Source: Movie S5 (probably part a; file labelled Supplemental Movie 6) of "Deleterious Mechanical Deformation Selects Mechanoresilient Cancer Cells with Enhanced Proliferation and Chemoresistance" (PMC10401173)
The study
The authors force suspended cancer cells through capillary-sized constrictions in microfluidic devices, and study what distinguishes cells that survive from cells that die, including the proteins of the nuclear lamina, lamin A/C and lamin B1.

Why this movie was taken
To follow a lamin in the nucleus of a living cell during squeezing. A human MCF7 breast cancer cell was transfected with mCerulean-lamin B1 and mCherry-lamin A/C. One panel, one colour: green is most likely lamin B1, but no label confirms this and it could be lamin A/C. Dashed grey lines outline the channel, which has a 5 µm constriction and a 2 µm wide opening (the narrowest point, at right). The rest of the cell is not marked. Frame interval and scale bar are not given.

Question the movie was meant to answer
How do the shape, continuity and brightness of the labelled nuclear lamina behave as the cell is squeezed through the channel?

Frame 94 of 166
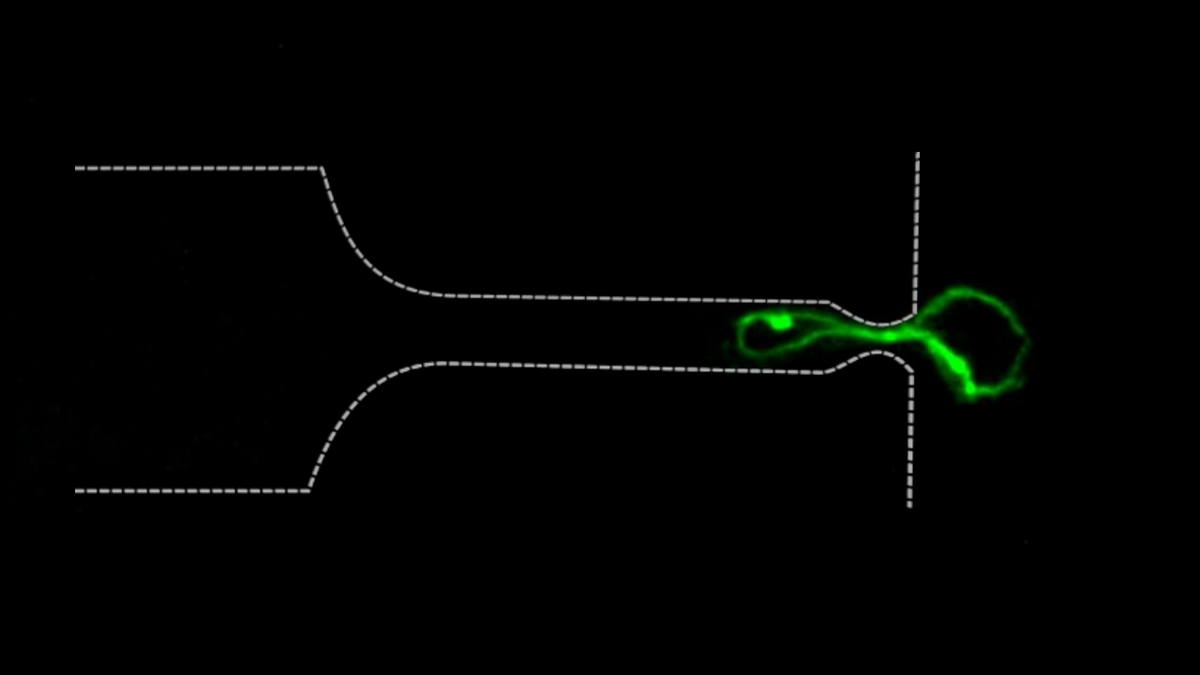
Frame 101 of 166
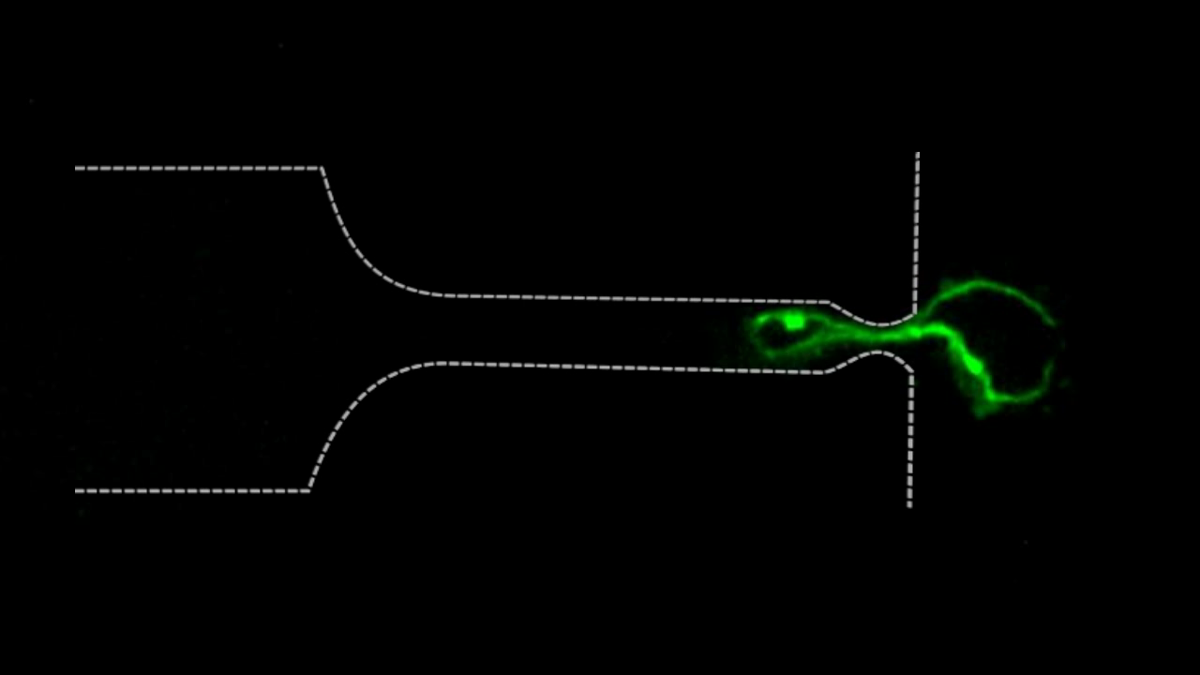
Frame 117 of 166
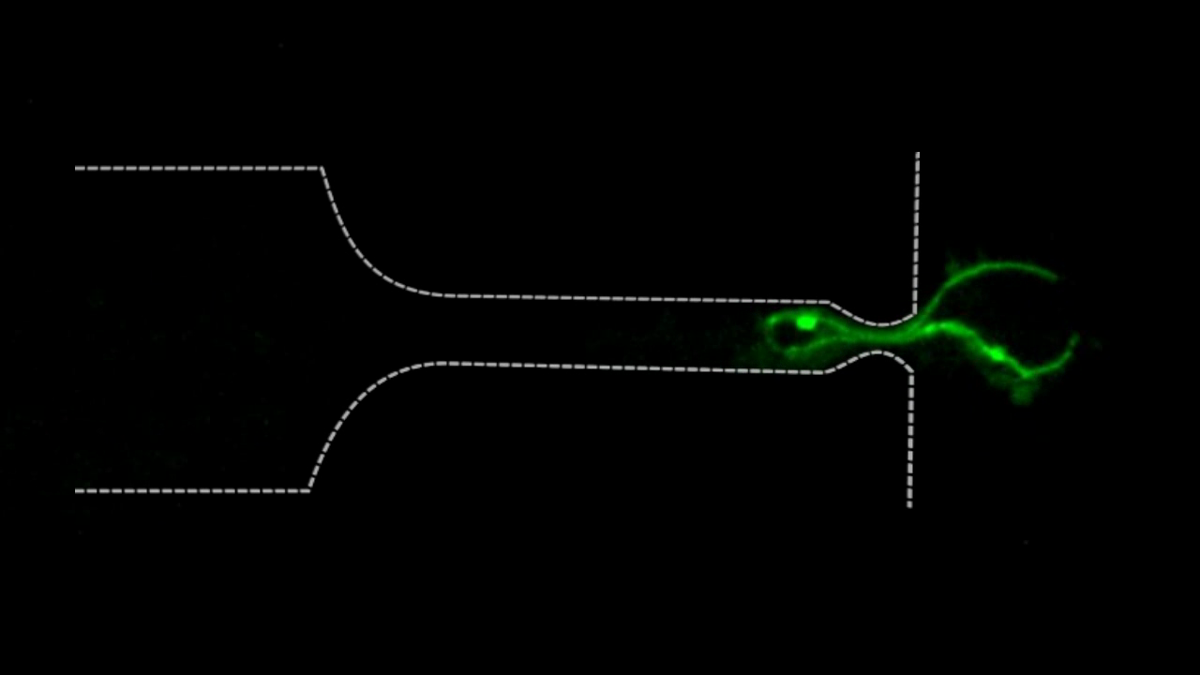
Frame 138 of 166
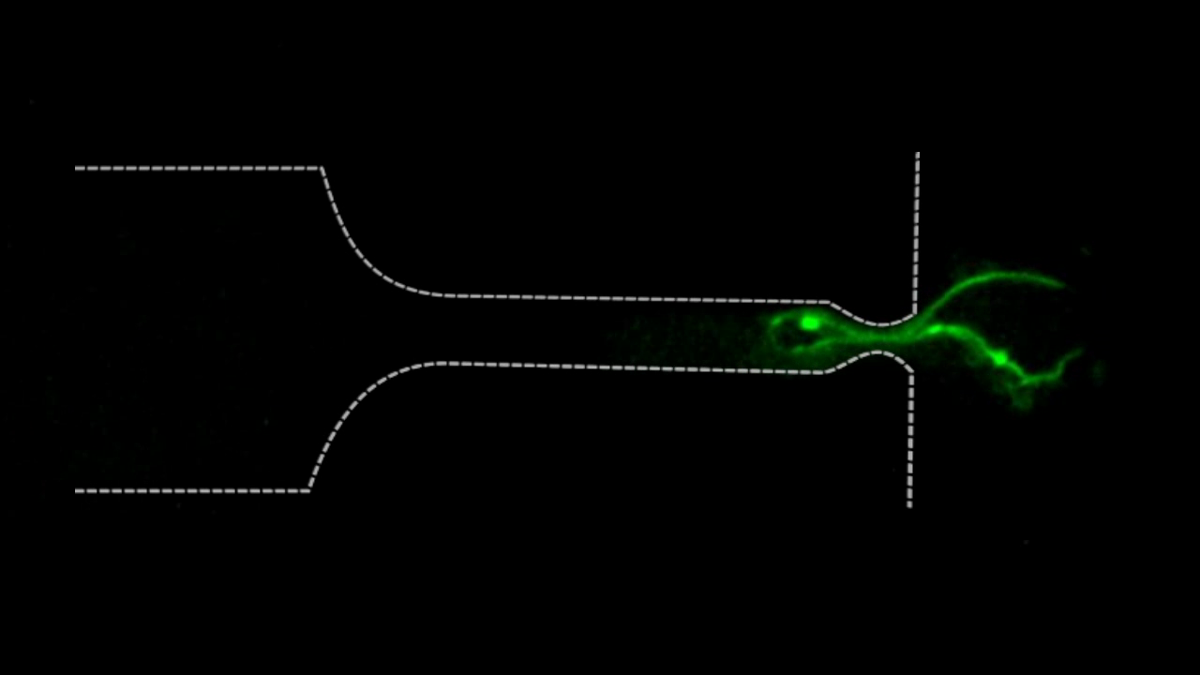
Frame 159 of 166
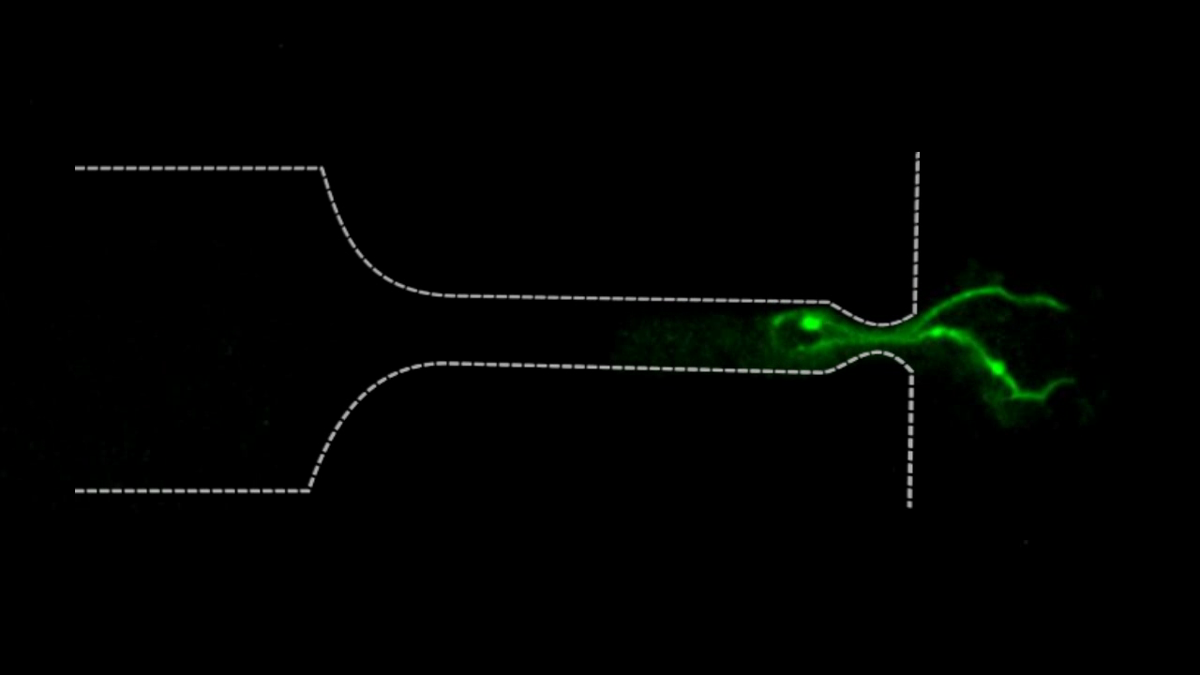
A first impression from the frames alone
Diffuse lamin B1 builds up behind the nucleus, opposite the visible front gap. Signal appears beside the rear lobe at nearly the same time as the front opens, then fills the channel width for about 10 µm behind. A soluble leak from the front should appear in front, yet there is little haze there. Farnesylated lamin B1 is normally membrane-bound, so candidates are spread through outer membrane and ER, release of unassembled overexpressed protein, or a second breach at the rear. The plugged neck may turn the trailing cytoplasm into a closed pocket that retains protein, while protein at the front is diluted or lost.

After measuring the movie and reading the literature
Lamin haze behind one ruptured nucleus
In one squeezed cancer cell, while the nucleus tears open at its front, faint lamin B1 signal appears and spreads through the cell's trailing end behind the plugged channel, together with faint lamin A/C; where it comes from was not tested.

The source of this signal could not be tested: the data hold no soluble nuclear reporter, ER marker, z-stack or unlabelled squeezed cell, and only one cell carries a lamin B1 label. What follows is one event in 1 of 1 cell.

The observation itself holds. Behind the nucleus the channel is black until about frame 104, then fills with a faint, nearly even green haze that reaches about 10 of 255, about 12 um long, bounded by the channel walls and a sharp rear edge. The same channel reads 0.00 ahead of the intact nucleus and 0.0-0.14 behind it. The front is not free of haze, only poorer, about 1.6 against 12.

Two parts must be kept apart. A brighter halo under the rear lobe appears at frames 93-96; its texture is fixed, so crumpled or out-of-focus lamina is a real alternative. The far haze starts later and keeps growing.

Another file is the lamin A/C channel of this same cell. It fixes green as lamin B1, and shows red haze in the same pocket from frame 104, against 105 for green. Two lamin A/C beads behind the nucleus vanish at frames 92-93, before the front gap is resolved at 98. The order is seen; a common cause is not. Because lamin A/C lay outside the nucleus before rupture, and another intact cell has faint cytoplasmic lamin A/C from the start, red haze may be dispersed beads and does not prove release from the nucleus.

The preferred reading is that lamin B1 reaches the trailing cytoplasm once the nuclear barrier fails, and that the plugged neck holds it there. About even odds. Several measurements count against a simple version. Rim loss and haze gain do not match: the rim falls mostly before frame 123, the far haze rises mostly after. Red stays in the front bulb for more than ten frames after the gap opens. Green rims brighten without explanation at frames 86-92 while red does not, and the black level is clipped. A rear breach, ER spread, and a late gain or autofluorescence change remain open. The first reader's suggestion of ER spread is neither shown nor excluded.

The paper calls lamin B1 intact until front rupture; its Figure S4f shows a faint trailing glow at 140 s without comment. The nearest opened paper, PMC8928808, shows lamin B dilution at the leading tip and rupture. What is left as new is only the rear-side place and timing of lamin B1 signal in one cell.

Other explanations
1. Second breach at the rear lobe (about 20%, compatible with the best reading). For: the near halo hugs the lower rear lobe and precedes the resolved front gap. Against: no gap in the rear rim is seen in plane; out of plane was not tested.
2. Spread through outer membrane and ER (about 25%). For: near-halo texture is fixed (high-pass correlation 0.90-0.94 over 1-20 frames). Far haze also keeps a weak fixed texture (0.34 at 1 frame, 0.14-0.25 later), which does not exclude a membrane pool. Against: flat far profile without an advancing front.
3. Out-of-focus rim or crumpled lamina: about 35% for the near halo, which is static and beside the rim; <10% for the far haze, which lies tens of pixels from any visible rim and ends sharply.
4. Green-to-red bleed-through: red haze stays about 2 while green rises from 1 to 10, which does not fit, but red is near the 8-bit and compression floor. It would affect only the second-label evidence.
5. Rising autofluorescence, gain or black-level change (about 20% as a main cause of the late far haze). For: late total green rises (1017k at 123 to 1121k at 165) with steady rims, and there is no unlabelled cell. Against: haze is confined to the pocket and the far field stays close to zero.

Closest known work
Nearest opened: PMC8928808 (Pfeifer 2022). Same: live tagged lamin B1 in aspirated or squeezed cancer nuclei, lamin B loss at the leading tip, rupture, and (from its introduction) nuclear proteins mislocalised to cytoplasm. Differs: the passages read report no lamin B1 in the trailing cytoplasm.
PMC9617480 (opened; Kono 2022): laser rupture; NLS reporters leak to the cytoplasm, nucleoplasmic lamin C goes to the rupture site, LB1 does not accumulate there. Differs: no constriction, no cytoplasmic LB1 pool in the passages read.
PMC12669966 (abstract only): lamin B1 loss marks ruptured blebs. PMC11208511 (abstract only): capillary constriction ruptures nuclei of breast cells.
What is left as new: only the rear-side, walled-in location and its timing for lamin B1, in one cell. Both opened papers were read by keyword; the search covered PMC titles and abstracts only.

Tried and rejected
A first channel profile used rows above the channel and read zero; redone with measured walls. A front-rim scan was centred outside the lobe; redone. Mass balance as proof of a rim source came out against it. The fall of red in the front bulb from frame 84 to 96 was dropped as evidence because the box still includes rim at first; red then stays about 4 until frame 111. FRET release by mCherry bleaching does not explain the abrupt green brightening, since red falls smoothly. Haze texture as proof of soluble protein was rejected: too faint and compressed. The rear-lobe interior could not be separated from its rim. The near-equal onset of red and green haze was not taken as proof of nuclear release of lamin A/C, because lamin A/C lay outside the nucleus earlier.

